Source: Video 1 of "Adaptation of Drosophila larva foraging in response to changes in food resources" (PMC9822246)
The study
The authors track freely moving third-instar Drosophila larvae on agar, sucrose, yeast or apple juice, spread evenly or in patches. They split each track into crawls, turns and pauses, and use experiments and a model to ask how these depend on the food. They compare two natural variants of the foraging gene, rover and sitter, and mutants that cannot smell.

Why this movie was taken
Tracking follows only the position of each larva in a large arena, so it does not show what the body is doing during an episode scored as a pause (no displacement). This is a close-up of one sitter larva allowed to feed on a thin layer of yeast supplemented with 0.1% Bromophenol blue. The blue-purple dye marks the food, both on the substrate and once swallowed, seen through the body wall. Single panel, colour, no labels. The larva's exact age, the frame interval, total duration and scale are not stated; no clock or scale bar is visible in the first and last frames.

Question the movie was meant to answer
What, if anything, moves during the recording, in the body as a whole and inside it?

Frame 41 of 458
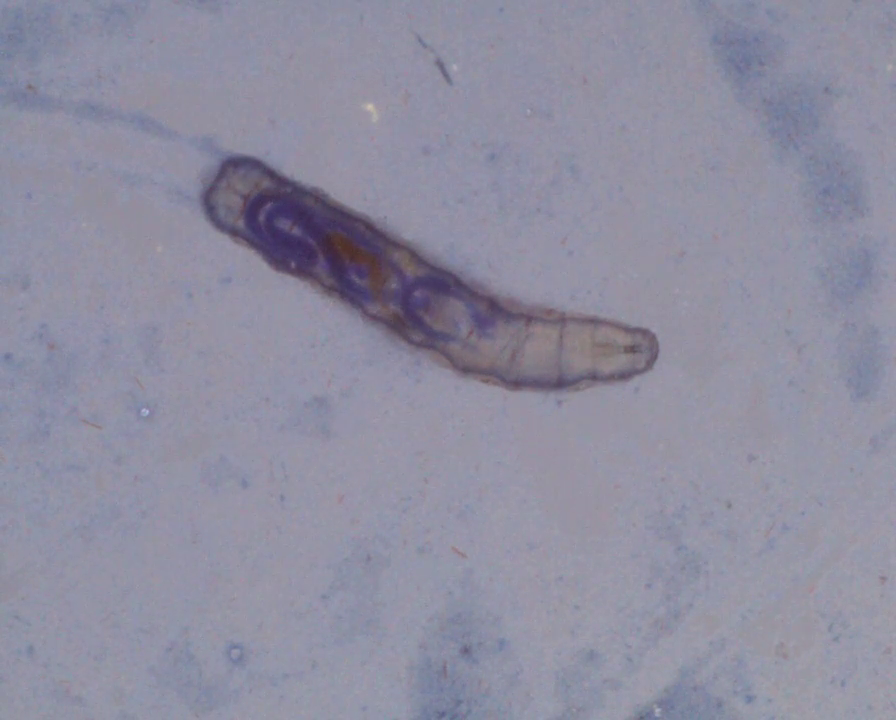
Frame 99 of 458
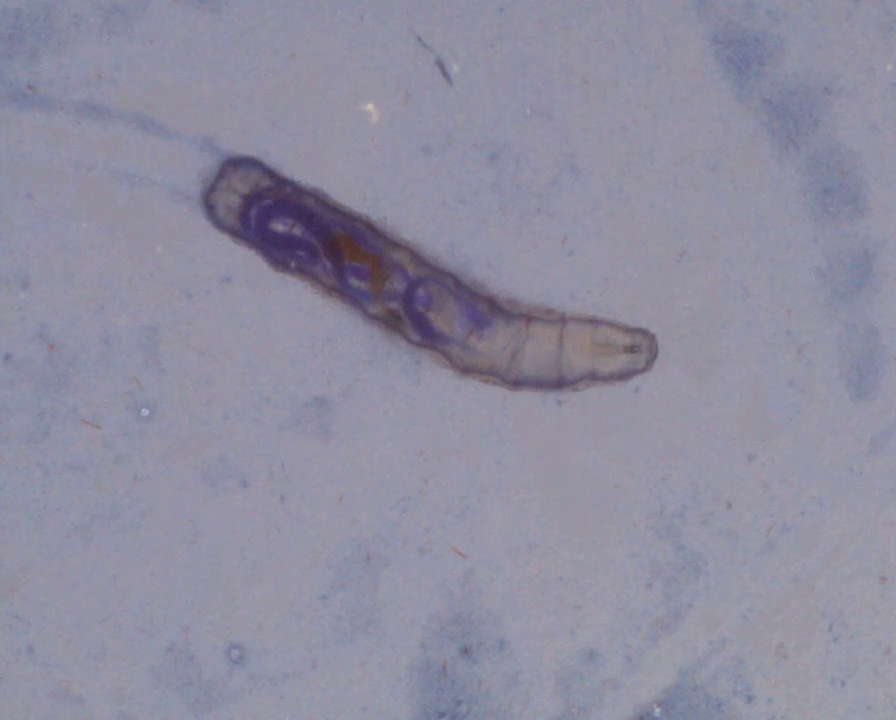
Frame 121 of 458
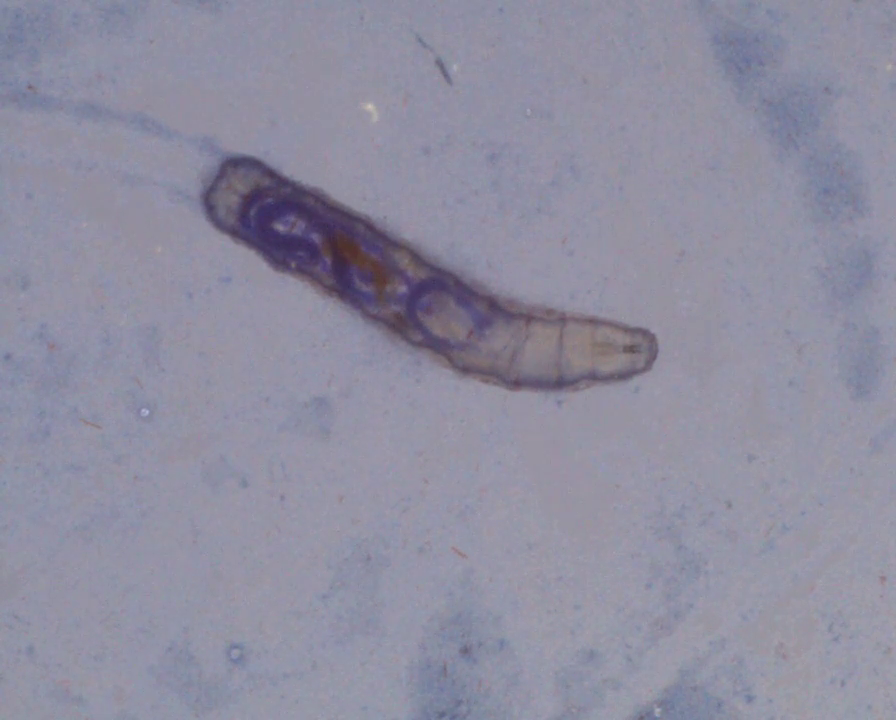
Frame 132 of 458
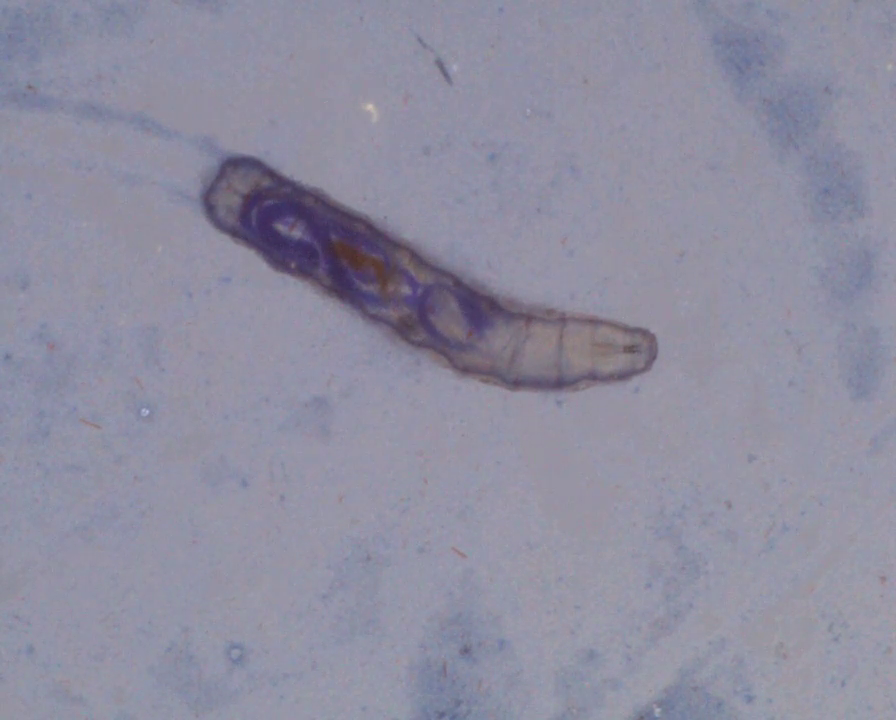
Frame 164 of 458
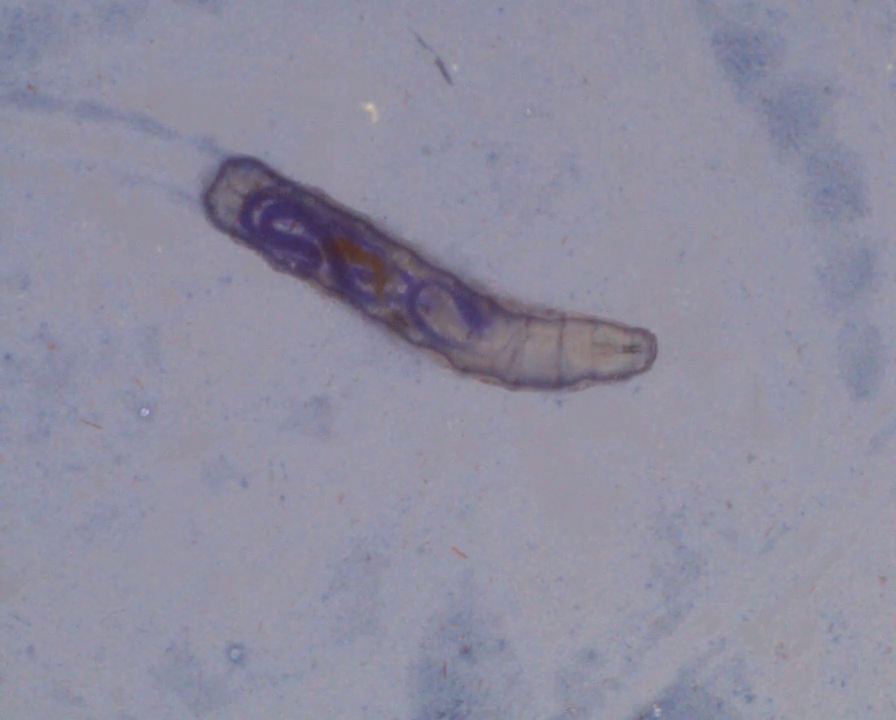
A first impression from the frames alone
One dense food mass shuttles both ways round a gut loop, with long rests at each end. Seen: dye leaves the headward limb at about frames 30, 170 and 316, passes the arch and the tail-side limb in order, and rests low in the loop. It then returns by the reverse route by about 130, 293 and 412. Each crossing is short compared with most rests. Known: gut muscle can mix food as well as propel it. Inference: contraction waves can start from either end of this stretch, and something at each end (a sphincter, a bend or sustained tone) turns the mass back. A semi-closed mixing chamber would raise residence time without net flow. Successive outward trips start 140 and 146 frames apart, which hints at a pacemaker, but there are only two intervals.

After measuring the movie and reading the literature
Food shuttles back and forth in larval gut
In one fly larva lying still, a clump of swallowed food travels to and fro round a front gut loop; a squeeze from the head end follows it on each outward trip, but what brings it back is not seen.

First, the limits. This is one larva, one movie, one plane of view and no clock. Beads, calcium imaging and 3D views do not exist here. One test went against the reader: no narrowing was found behind the food on any of three returns, so contraction waves from both ends are not shown.

What is seen is clear. The larva's head outline stays within a fraction of a pixel, while one dense dyed mass moves round a front gut loop and back. It makes 3 of 3 outward trips (crossing the headward limb at frames 32, 171, 318) and 3 of 3 full returns (129, 293, 412), plus a return ending as the movie opens. It passes the arch each way, and a trace that follows the tube sideways repeats the zigzag. Frames are not repeated and the background does not drift. A rear dyed loop gives no zigzag, only displacement in step with the tail. Gut sliding correlates weakly with the bolus. Full conservation of dye could not be shown.

On all three outward trips a narrowing starts headward and travels tailwards behind the mass, about 28 px in 9-11 frames. Three more narrowings occur at the head end without a departing mass (frames 119, 261, 409). Only the one at 261 clearly travels; the other two do not pass. All three fall near a return, so they may be part of it. A steady pacemaker is therefore possible but not established, and the reader's two intervals cannot establish one either.

The best explanation, about 75%, is two-way transport of food within anterior midgut by gut muscle, at least outward. Muscle action, mixing and longer residence are inferred. No sphincter is seen, and the low turning point differs between trips. The return could be a wave too faint to isolate, passive recoil, or pressure; a tail contraction overlaps only one of three. Exchange between caeca is not excluded.

The source paper says gut contents move during pauses and suggests digestion. Its two figures on this condition plot locomotion only, and the reporting form has nothing on it. The nearest paper opened, PMC2933646, measures contractions and a valve at the larval midgut junction. PMC11584180 shows retention ahead of that valve. What remains is the repeated reversal of a food mass in an intact paused larva, not described in the passages I read. Two-way gut mixing is familiar in animals (established knowledge), so I score this a new case of a known kind.

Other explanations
1. Loop rolling or overlap changes (about 8%). For: the gut slides (brown patch about 25 px) and the arch overlaps another dyed stretch. Against: position correlates weakly with that sliding (r=0.37; velocities 0.14); travel exceeds 100 px in a persistent tube. Only 3D imaging would exclude it.
2. Exchange between two gastric caeca (about 13%). For: both limbs fade out at the front; a thin dyed tube joins the arch. Against: a compact mass crosses an even tube. Not excluded; changes anatomy, not shuttling.
3. Body-wall or tail contraction pushes the food (about 6% as sole driver). For: the tail contraction at 256-300 overlaps 1 of 3 full returns, and the rear loop moves with it. Against: the other 2 of 3 returns (about 105-135, 380-415) have no tail contraction. Passive return by pressure or elastic recoil remains open, since no return wave was isolated.
4. One-way transit of fresh boluses (about 3%). Against: continuous reversing trace.
5. Drift, repeated frames: excluded. Isolated frame jumps at 94, 185, 250, 341, 428 do not match reversals.
The estimates overlap and need not sum to 1.

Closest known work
Nearest opened: PMC2933646 (LaJeunesse 2010). Same: Drosophila larval midgut, contractions at the anterior/acid junction (about 10/min, needing DH31 cells), valve-like narrowing at a U-bend, Bromophenol Blue marking. Differs: it counts contractions at the junction; the passages read do not describe a bolus repeatedly reversing in an intact larva. That path and timing, in one animal, is what is left as new.
PMC11584180 (2024; passages opened): food bacteria held in the anterior midgut by a valve; contraction waves in dissected guts. No shuttling in passages read.
PMC10822924 (2024 review; passages opened): TARM muscles anchor proventriculus, caeca and anterior midgut; deletion reduces food transit.
PMC6138423 and PMC4244571: abstract openings only, visceral contractions and defecation cycles.
Antiperistalsis and mixing in other insects: established knowledge from memory, not tested; searches 18, 24, 25, 33, 34 found no matching open paper.

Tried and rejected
Against my first reading: travel of all six head-end narrowings (4 of 6 pass); a matching narrowing behind returns (0 of 3); an independent pacemaker (too few intervals, extra narrowings lie near returns). Heartbeat or mouth-hook clock: no spectral peak, no positive control, so all rates stay in frames. Dye conservation: uninformative because of loop motion and overlap. Whole-gut sliding as driver: weak correlation. Rear loop as control: no zigzag, displacement in step with the tail. Body-axis kymograph: slow shifts only.

